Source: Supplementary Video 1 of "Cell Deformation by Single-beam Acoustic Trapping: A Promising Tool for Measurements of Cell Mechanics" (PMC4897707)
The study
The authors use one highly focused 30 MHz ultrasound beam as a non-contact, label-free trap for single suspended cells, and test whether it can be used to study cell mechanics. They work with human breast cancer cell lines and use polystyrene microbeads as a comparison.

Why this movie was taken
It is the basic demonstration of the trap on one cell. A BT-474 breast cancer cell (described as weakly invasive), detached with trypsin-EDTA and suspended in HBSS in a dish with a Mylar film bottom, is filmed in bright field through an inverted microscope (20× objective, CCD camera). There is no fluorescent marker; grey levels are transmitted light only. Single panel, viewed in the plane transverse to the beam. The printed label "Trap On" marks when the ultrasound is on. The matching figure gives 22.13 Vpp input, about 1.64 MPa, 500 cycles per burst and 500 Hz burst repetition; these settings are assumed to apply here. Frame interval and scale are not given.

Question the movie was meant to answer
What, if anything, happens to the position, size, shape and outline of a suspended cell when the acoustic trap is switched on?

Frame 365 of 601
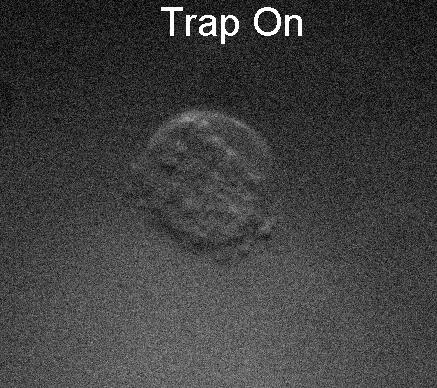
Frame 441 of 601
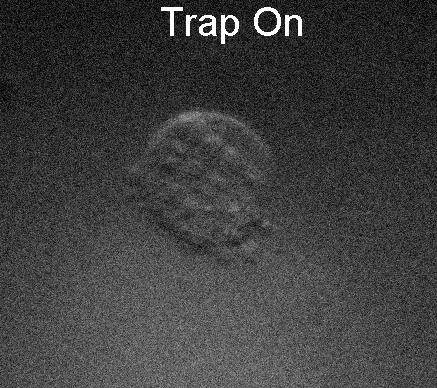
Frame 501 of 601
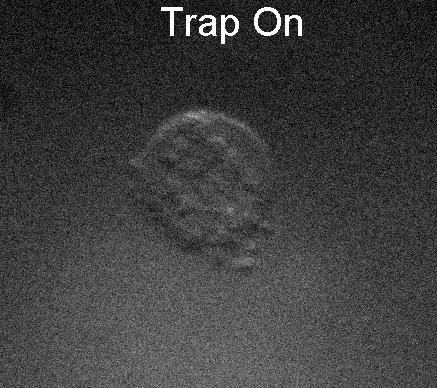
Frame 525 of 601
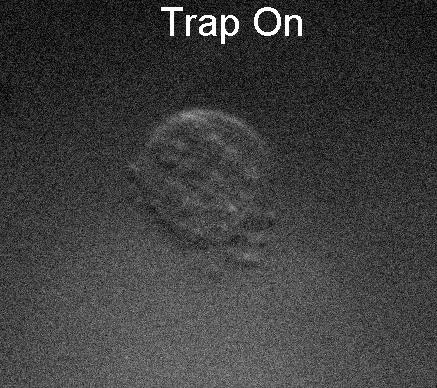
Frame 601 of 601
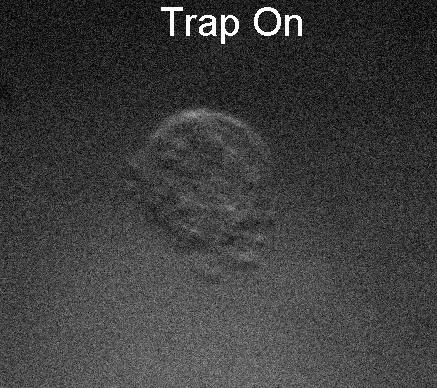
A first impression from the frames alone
Projections accumulate on one side of the cell during prolonged trapping and do not go back. In the frames, a bump enlarges near 361-365, a second patch appears by 378, extends and splits by 498-501, and a further faint projection appears under the pole near 520 and rounds up by 601. The opposite arc keeps its smooth curve. The pose swings back and forth by only a few degrees, yet the margin never returns to its appearance at frames 219-343, which tilt alone would be expected to restore. Inference: blebs from a locally weakened cortex under sustained acoustic load are plausible, although slow net tilt or spontaneous blebbing after detachment is not excluded.

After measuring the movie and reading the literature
Sound-trapped cell grows bulges along one edge
In one cancer cell held in a strong sound beam, small bulges on the lower right edge reach further out late in the film and stay further out to its end; the authors already report blebbing for this movie, and whether the sound causes it is untested.

What cannot be tested comes first: there is one trapped cell, no untrapped or lower-pressure cell, no membrane, actin or viability label, no z-stack and no trap-off period. What the bumps are, and whether sound causes them, is inference.

What is seen, in 1 of 1 cell, is this. Averaged frames show rounded bumps outside the lower-right rim. None is visible before trapping or at frames 9-15, though the cell was moving and differently posed; they are visible by 31-39. Their area is flat from 61 to 343 and the late increase is real: with the interior turned to the same in-plane angle, frames 491-513 have area 418-531 px and reach 103-106 px, against 185-261 and 87-91 at frames 301-353. An unregistered measure at three thresholds agrees. The margin stays enlarged to the end, with a slight decline.

Several results narrow the first reader's account. Frame 361 is an enlargement, not the start. Area falls back into its early range at 425-437 before rising for good after about 440. The opposite arc reads zero, but copied bumps are recovered there only at or near full strength, so smaller ones would be missed; small bumps also grow on the left. "Mostly lower right" is the safe wording.

Fixed folds turned into view are unlikely as the whole answer: the needed tilt is near 29 degrees (inference), while the interior shifts by about 4 px at most after 343. Yet interior correlation falls and both jumps coincide with fast turns, so some tilt is not excluded. Debris is unlikely: the bumps turn with the cell in 3 of 3 fast turns. Focus drift is unlikely.

Blebbing is the best reading, about 80%. A causal role of sound is about even: bumps appear after trapping, but trypsin-detached cells may bleb on their own. The bead shows no lasting projection, but has no membrane and controls only for imaging.

The paper already reports blebbing in several cells above about 1.64 MPa, cites this video and proposes separation of membrane from cytoskeleton. All six figures were viewed; none plots blebs. What remains is an unreported time course in one cell. A link between enlargement and turns holds in 2 of 3 turns, fails at 291-301, and a large part of the growth occurs without a turn, so it is not shown. Interest is low.

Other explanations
1. Fixed folds tilted into view (about 12% as full explanation). For: both jumps coincide with fast turns and brief blur; interior correlation falls and the interior shifts by up to about 4 px (2.8, 3.0) late. Against: to show at 86 px a bump standing 98 px out needs about 29 deg of tilt (inference), and the interior shift is far smaller; reach also rises from 96.8 to about 103 px between jumps. A z-stack would be needed to exclude it.

2. Spontaneous blebbing after trypsin detachment (about 40% as main cause). For: no untrapped control; later tweezer papers exclude blebbed cells before measuring. Against: no bumps visible before trapping, but that record is about six frames in another pose.

3. Focus or display drift (under 5%). Sharpness is 17-19.6 with no lasting change; grey falls only from 67 to 63.

4. Debris (about 4%). The main bumps turn with the cell; the faint piece under the pole after 521 was not tracked alone.

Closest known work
Nearest: PMC4897707 (source, opened): same cell and movie, blebbing and the same proposed cause. Left as new: only the time course and position in this one cell.

PMC8433385 (opened by keyword): acoustic tweezers on breast cancer cells; deformation, then rupture and lysis at rising voltage; blebbed cells excluded.
PMC7281163 (opened by keyword): similar trap up to 1 MPa; blebbed cells excluded.
PMC5709380 (opened by keyword): cytochalasin-treated suspension cells; a weak cortex zone gives a bleb, which retracts within minutes when the cortex re-forms; no ultrasound.
PMC5658370 (opened by keyword): short-pulse trapping, no bleb passage. PMC11479296: no match for 'bleb'.

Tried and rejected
The first registration run gave no output and was replaced. Fixed-sector areas were rejected as the main measure because rotation moves bumps between sectors. The claim that the opposite arc has no bumps was narrowed after the copy-in test showed weak sensitivity. The claim of steady one-way growth was narrowed after the dip at 425-437. A stepped link to turns was narrowed by the turn at 291 and by growth without turns. No micrometres or seconds are given: the Figure 1 scale bars look inconsistent and the frame interval is unknown. Seven literature searches covered open titles and abstracts only.

